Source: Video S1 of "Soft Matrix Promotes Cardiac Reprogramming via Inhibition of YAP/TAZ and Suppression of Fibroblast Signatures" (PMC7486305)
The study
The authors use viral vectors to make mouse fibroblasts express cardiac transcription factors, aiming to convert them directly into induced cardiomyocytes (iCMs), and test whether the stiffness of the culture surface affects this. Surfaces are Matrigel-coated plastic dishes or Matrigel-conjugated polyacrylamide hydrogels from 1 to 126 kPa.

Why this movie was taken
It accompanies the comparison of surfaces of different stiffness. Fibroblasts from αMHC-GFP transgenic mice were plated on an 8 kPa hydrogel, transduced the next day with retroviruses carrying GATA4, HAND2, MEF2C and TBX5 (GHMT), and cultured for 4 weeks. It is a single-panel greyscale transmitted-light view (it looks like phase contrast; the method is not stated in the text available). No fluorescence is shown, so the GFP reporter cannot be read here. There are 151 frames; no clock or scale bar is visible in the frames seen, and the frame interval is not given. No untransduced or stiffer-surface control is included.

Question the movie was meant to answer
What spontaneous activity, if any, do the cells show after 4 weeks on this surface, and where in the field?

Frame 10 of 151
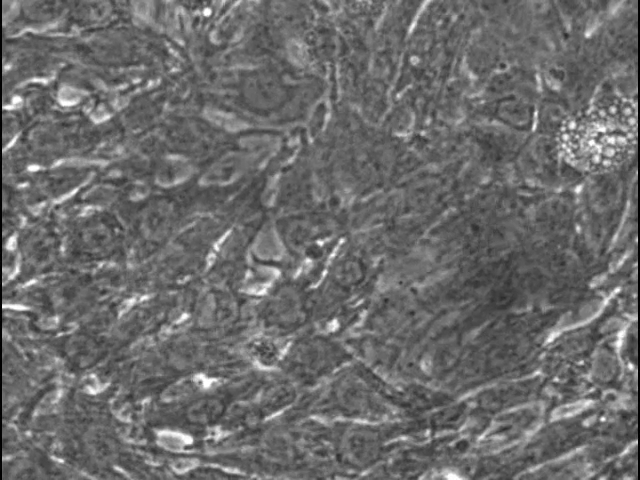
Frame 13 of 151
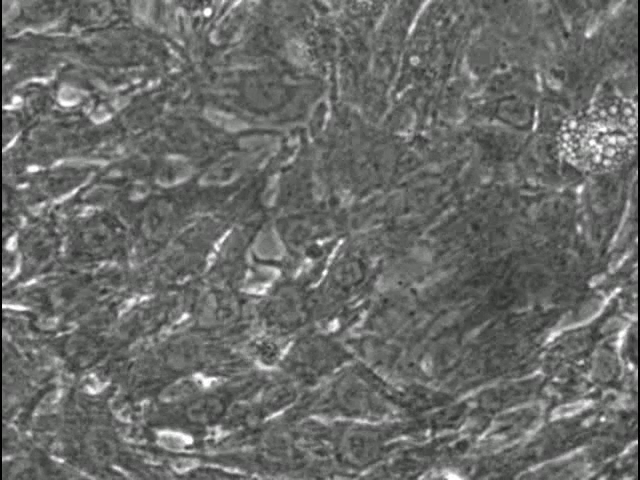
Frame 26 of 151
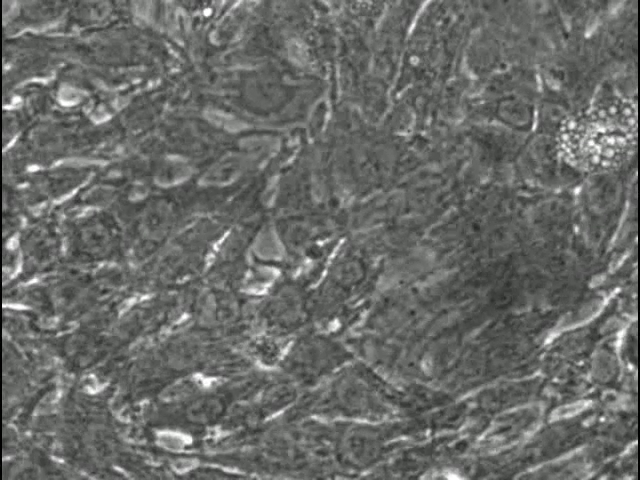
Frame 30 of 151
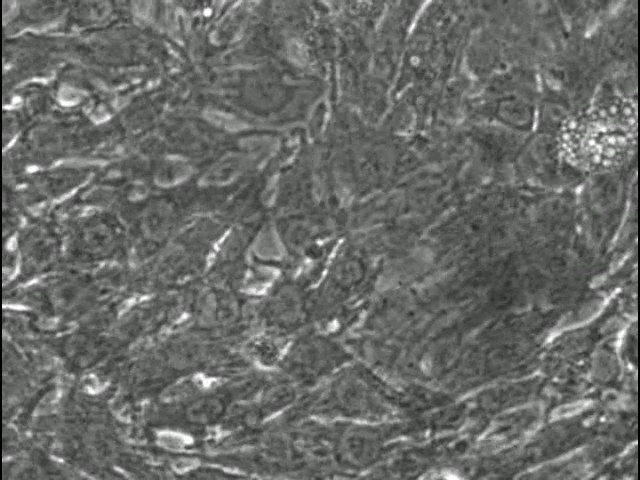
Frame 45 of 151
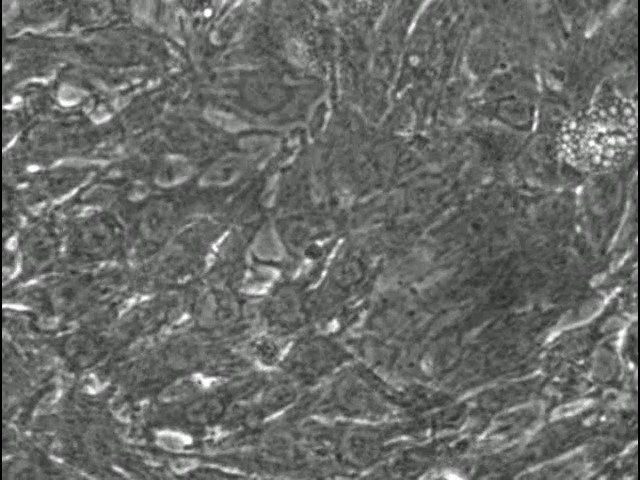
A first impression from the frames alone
Two separated sites keep a fixed beat order while the pauses vary, pointing to one-way coupling. Seen (notes): the cell beside the granule-rich cell follows the other site by four to six frames at all 13 beats, although its own intervals range from about 9 to 15 frames. Where both peaks are recorded, leader-to-follower delays are about 5-6 frames (45-46 to 51, 74 to 79, 110 to 115, 119 to 125, 131 to 137, 142 to 146-147), while follower-to-next-leader gaps vary from about 4 to 10 (64 to 74, 101 to 110, 115 to 119, 125 to 131). Inference: the nearly constant lag in one direction only argues against two clocks that happen to match and gives the link a direction. The lag is longer than a whole beat's rise, and cells between do not visibly beat in sequence, so a slow conducting bridge, stretch triggering or a hidden shared driver are all possible.

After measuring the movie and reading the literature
Two distant beating spots mostly take turns
In one sheet of fibroblasts converted towards heart cells, 13 of 14 contractions at one spot were followed about half a cycle later by a contraction at a second spot, but once the two coincided, and the short record cannot separate a link from two clocks of nearly equal rate.

The question is whether two separate contracting sites among GHMT-reprogrammed fibroblasts keep a fixed beat order, and whether that shows one driving the other. The causal tests, cutting the path or blocking junctions, cannot be run on one movie. What follows concerns one pair of sites.

Both sites are real. Displacement mapping puts the "leader" by the left-edge round-nucleus cell and the "follower" beside the dark-granule cell, about 200 pixels away. Each shows flanks converging at its beats, with no visible wave crossing the cells between. The 12-frame compression refresh and bad frame 105 do not produce this.

The order mostly holds. Of 14 leader events, 13 are followed within about 4-8 frames, but only 9 within the reader's 4-6. Twelve sub-frame lags average 6.2, SD 1.1, similar in both halves and in pairs the reader did not list. The exception is near frame 65, where the left patch repeats its beat pattern just as the follower beats. Overlapping motions there leave its owner unsettled.

Is this more than two clocks of similar rate? Dropping the exception, the lag spread beats shuffled intervals at p=0.002. Keeping it, phase locking has p=0.012. This pair is the most locked of 55, but the best of 55 would look this good by chance with probability 0.089. The 13-of-14 count exceeds the shuffled mean of 5.2, but its window was set after the fact. Two points in one moving domain score 0.99, so the measure sees strong locking. Coupling is suggested, not established.

Direction fails the test. Dropping the exception, lags look steadier than reverse gaps, but p=0.13. Keeping it, they are no steadier: SD 1.94 against 1.76. Cross-correlation is nearly equal both ways, 0.48 and 0.44. Mutual antiphase locking fits at least as well as one-way driving.

The source paper counts beating cells, measures contraction velocity and shows a single-cell calcium trace; the text and figures I opened give no timing between cells. Synchrony through fibroblast bridges, and its loss, is known, with millisecond delays. Mechanical synchrony on elastic gels is known too. What would be left as new is near-antiphase timing between separated reprogrammed patches.

My reading: similar independent clocks 45%, mutual coupling 30%, one-way coupling 15%, mixed signals 10%. A recording several times longer, with calcium imaging, would decide.

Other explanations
1. Weak mutual coupling near antiphase, about 30%. For: lag 0.54 of a cycle; cross-correlation nearly equal both ways (0.48 and 0.44); alternation resumes after the coincidence. Against: family-wise p=0.089; no perturbation possible.
2. One-way coupling, left driving lower, about 15%. For: with the frame-65 event dropped, lag SD 1.1 vs gap SD 1.8, forward interval correlation 0.65 (p=0.03), reverse 0.09; reverse window count not significant (8 of 12, p=0.11). Against: variance asymmetry p=0.13; asymmetry vanishes with the event kept (SD 1.94 vs 1.76); leader interval also tends to follow follower timing (r=0.57, p=0.07); lag reaches 8 frames.
3. Several cells summed in the leader patch, about 10%. For: several motion modes; leader amplitude under half the follower's. Against: compact convergent centre at leader beats and little motion at the follower then, so passive pull by the follower does not explain most leader beats.
4. Hidden common driver: cannot be separated from 1 and 2 here. 5. Compression rhythm: rejected, beat phase wanders against the 12-frame refresh.

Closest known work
Nearest opened: PMC3123623 (passages). Cardiomyocytes joined through fibroblasts synchronise with added delay and sometimes lose synchrony. Same: beating sites joined across non-beating cells, with loss of synchrony. Differs: patterned cardiomyocytes, electrical recording, delays 0.7-11 ms against beat intervals of 0.65-1.1 s; here the lag is half a cycle, so a plain fibroblast bridge fits poorly.
PMC5797104 (passages): theory of mechanically paced cardiomyocytes, citing cells about 100 micrometres apart on an elastic gel that synchronise without contact, with phase slips when pacing by a probe is only intermittent. Same: soft gel, separated cells. Differs: no iCMs, no half-cycle lag between two cells in the passages read.
Not opened (abstracts only): PMC8178324 (synchronised cardiomyocyte clusters), PMC8313529 (mechanical communication between aggregates).
Left as new, if coupling is real: near-antiphase timing between two separated iCM patches. My limited searches returned no such measurement.

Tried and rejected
Whole-field component analysis gave mixed domains. Single-pixel traces at the leader mixed neighbours, so I used flank convergence and a spatial template. The upper-centre cell (350,190) was considered as a partner: slower, does not match the reader's frames. The frame-105 glitch was first counted as a beat and removed. A four-component split of the leader patch did not settle who owns the frame-65 event. My first leader map used two follower frames (64, 101); repeated correctly in a check, same place. The 13-of-14 window result was not taken as proof because the window is post hoc; the p=0.002 result was not taken as proof because it drops the exception and ignores pair choice.

